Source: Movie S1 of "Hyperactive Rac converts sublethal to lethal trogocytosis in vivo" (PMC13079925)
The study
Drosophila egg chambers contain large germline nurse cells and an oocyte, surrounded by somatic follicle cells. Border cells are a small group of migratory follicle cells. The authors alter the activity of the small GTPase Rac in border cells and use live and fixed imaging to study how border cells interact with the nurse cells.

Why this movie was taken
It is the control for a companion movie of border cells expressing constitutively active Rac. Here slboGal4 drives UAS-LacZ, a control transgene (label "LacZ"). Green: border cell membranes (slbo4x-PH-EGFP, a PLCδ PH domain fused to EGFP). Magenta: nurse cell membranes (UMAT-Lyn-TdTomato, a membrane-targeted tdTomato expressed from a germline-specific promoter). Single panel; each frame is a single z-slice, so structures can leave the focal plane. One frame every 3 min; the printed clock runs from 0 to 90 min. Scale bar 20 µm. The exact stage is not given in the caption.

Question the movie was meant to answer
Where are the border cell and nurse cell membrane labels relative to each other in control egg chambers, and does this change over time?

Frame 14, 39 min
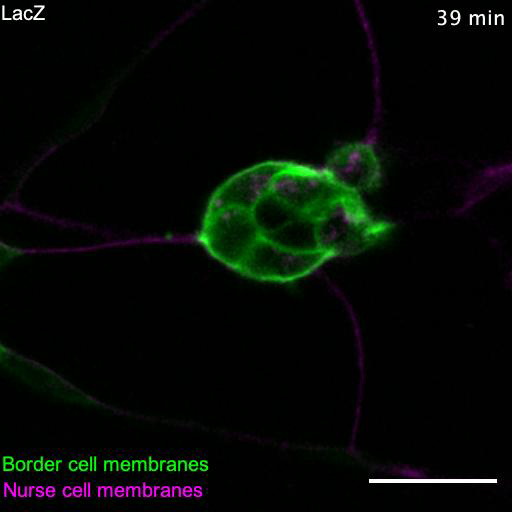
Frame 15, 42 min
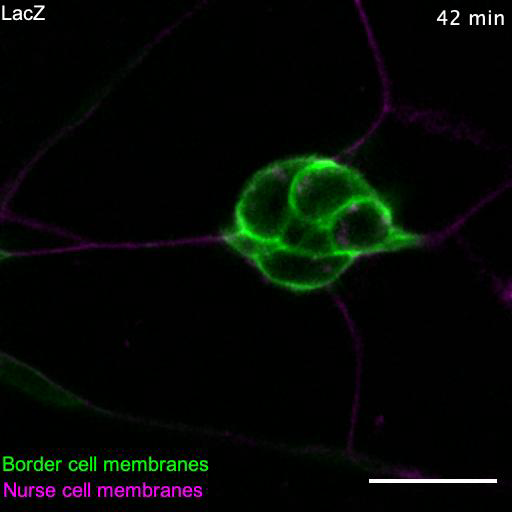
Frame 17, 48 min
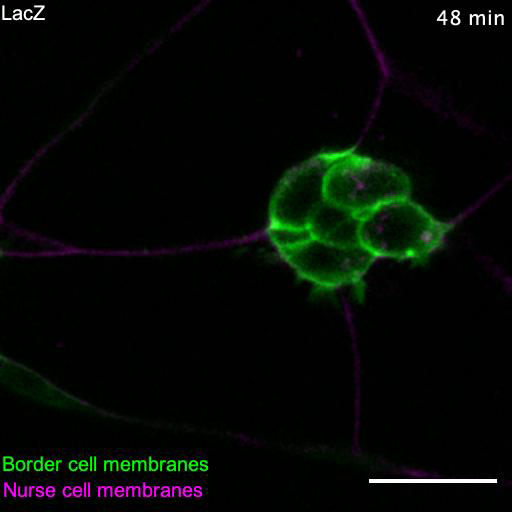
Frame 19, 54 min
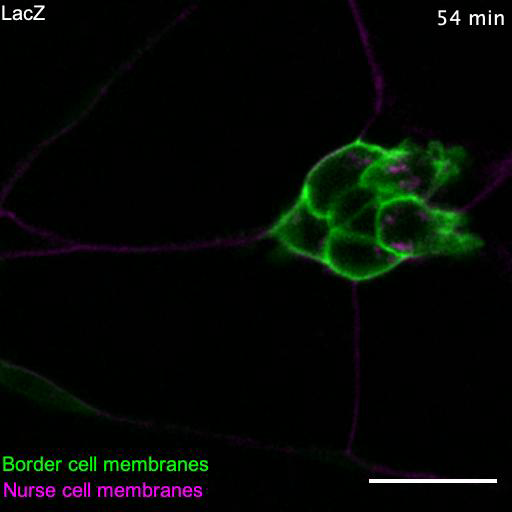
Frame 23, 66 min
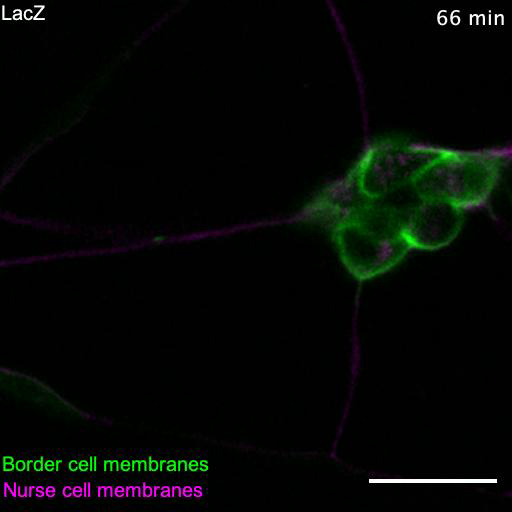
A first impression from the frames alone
Border cell membrane speck stays behind on the migration track. Seen: a PH-EGFP speck just behind the rear at 36-39 min stays at nearly the same place on the interface, visible again at 57 min and from 63 to 90 min as the rear moves far away. Inference: the retreating rear probably leaves membrane behind, as a torn retraction fibre or a migrasome-like remnant, on the path used by a collective in vivo. Lasting at least 50 min makes a dragged fibre unlikely. It could mark a path or be taken up by nurse cells.

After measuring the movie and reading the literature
Migrating fly cells seem to drop membrane specks
As a group of cells crawls through the fly egg chamber, a speck of labelled membrane about one micrometre across appears behind its rear and is still in nearly the same part of the tissue almost an hour later; specks were also seen behind two of four other control clusters.

Specks of labelled membrane were seen behind 3 of 5 control border cell clusters. What would prove they are severed packets could not be tested: there is no z-stack of Movie S1, second marker, electron microscopy or perturbation.

In Movie S1 the rear tip is at x=144 at 33 min. At 36 min it is at 177 and a compact green speck lies at 162, on ground the cluster covered one frame before. At 90 min the speck has shifted 31 px; two nurse membrane landmarks have shifted 32 and 40 px, so its net movement in the tissue is about 0.2-1.4 µm, while the rear has moved about 30 µm. In its bright frames the green excess is 24-82 over residuals of 3-4, far more than bleed-through. It is about 1 µm wide, blur included.

The track is not continuous. From 42 to 51 min only weak peaks appear, 1.3-5.4 µm off the bright-frame positions, and at 54 and 60 min nothing stands out. Even in bright frames the position spreads over 2.7 µm against distant, fluctuating landmarks. That it is one object rests on its return at 57 min to the tissue-relative position last seen at 39 min, and on the plausible excuse of a single focal plane.

Two of four other control migrations repeat it. In S14, a projection, a pair appears behind the rear at about 96 min, outshines all 119-123 control windows at 102-126 min and fades; it also carries red and blue signal. In S3 a green spot appears behind the rear at 36 min, and spots near the same vertex recur to 126 min, with frames missing. S5 and S10 show none, with lower sensitivity. S2 does not migrate.

The best reading, about 70%, is membrane left by the rear and held between nurse cells. Its main rival is a bead of an anterior tether: S3 shows a green strand from the anterior tip to the rear at 12-24 min that breaks. In S1 the speck starts at the rear, far from anterior green. A fibre below detection remains possible. Tearing is inferred; migrasome identity, path marking and nurse cell uptake are untested.

The source paper describes transfer the other way, and its panel of this movie ends at +27 min, before the speck. Figs. 1, 3 and 5 were opened; SI Fig. S3, which shows S14, was not, and the text searches were imperfect. The opened delamination paper mentions no such remnant in the passages found. Membrane left on migration paths is known elsewhere, so this is a modest new case of a known kind.

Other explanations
1. Bead or stub of an anterior tether from follicle or border-lineage cells (about 15%). FOR: in S3 a green strand joins the anterior tip to the rear at 12-24 min, then breaks and leaves an anterior stub. AGAINST: the S1 speck is first seen at the rear, more than 100 px from anterior green, with no line between; S14's projection shows an isolated pair. A torn bead would still be left-behind membrane.
2. Thin dragged fibre still joined to the cluster (about 5%). FOR: undetectably dim fibres cannot be excluded, and the position wanders by up to 2.7 µm even in bright frames. AGAINST: no net following of a rear that moves 30 µm.
3. Same material already inside a nurse cell (about 5%). FOR: sometimes lies just off the magenta line (39, 57 min). AGAINST: mostly on the interface; not resolvable here.
4. Two different specks before and after the gap, or unrelated granules, autofluorescence or compression artefact (about 5%). FOR: the gap at 42-54 min; red/blue signal in S14 specks (chroma smear or Lysotracker unresolved). AGAINST: green excess far above residuals, return to the same tissue-relative position at 57 min, no recurring on-interface equivalent elsewhere.

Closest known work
Nearest opened: PMC13079925 (source, same animals): transfer from nurse cells into border cells, the opposite direction. PMC9519887 (opened by keyword): live imaging of border-cell delamination, trailing cells detaching from the epithelium; passages found mention no membrane left on the track. What is left as new: specks behind 3 of 5 control clusters on the path, in this system.
Not opened: PMC11473597 and PMC9023195 (openings only): migrasomes form on retraction fibres behind migrating cells and can be released or taken up, including in zebrafish gastrulation; same general phenomenon, but no marker or fibre is shown here. PMC6718686 (opening only): rear contractility in border cells; a possible mechanism, no remnant mentioned.
Searches for border-cell remnants or Drosophila migrasomes gave no direct report; open-access titles and abstracts only.

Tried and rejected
I first took weak peaks at 42-51 min as the same speck filling the reader's gap; against the landmarks they are 8-34 px off the bright-frame positions, so that claim is withdrawn. First peak finder failed and its rerun was swamped by compression texture. In S3 automatic ranking after 42 min is dominated by cluster edges and ring canals, and the spot is missing from the top four at 42, 102 and 114 min, so the S3 repeat rests on selected peaks and pictures. S5 G-B subtraction showed no speck; cyan overlap makes it a weak negative. S10 viewed only; S2 non-migrating. Green bits below the interface near the rear at 45-51 min were not followed.

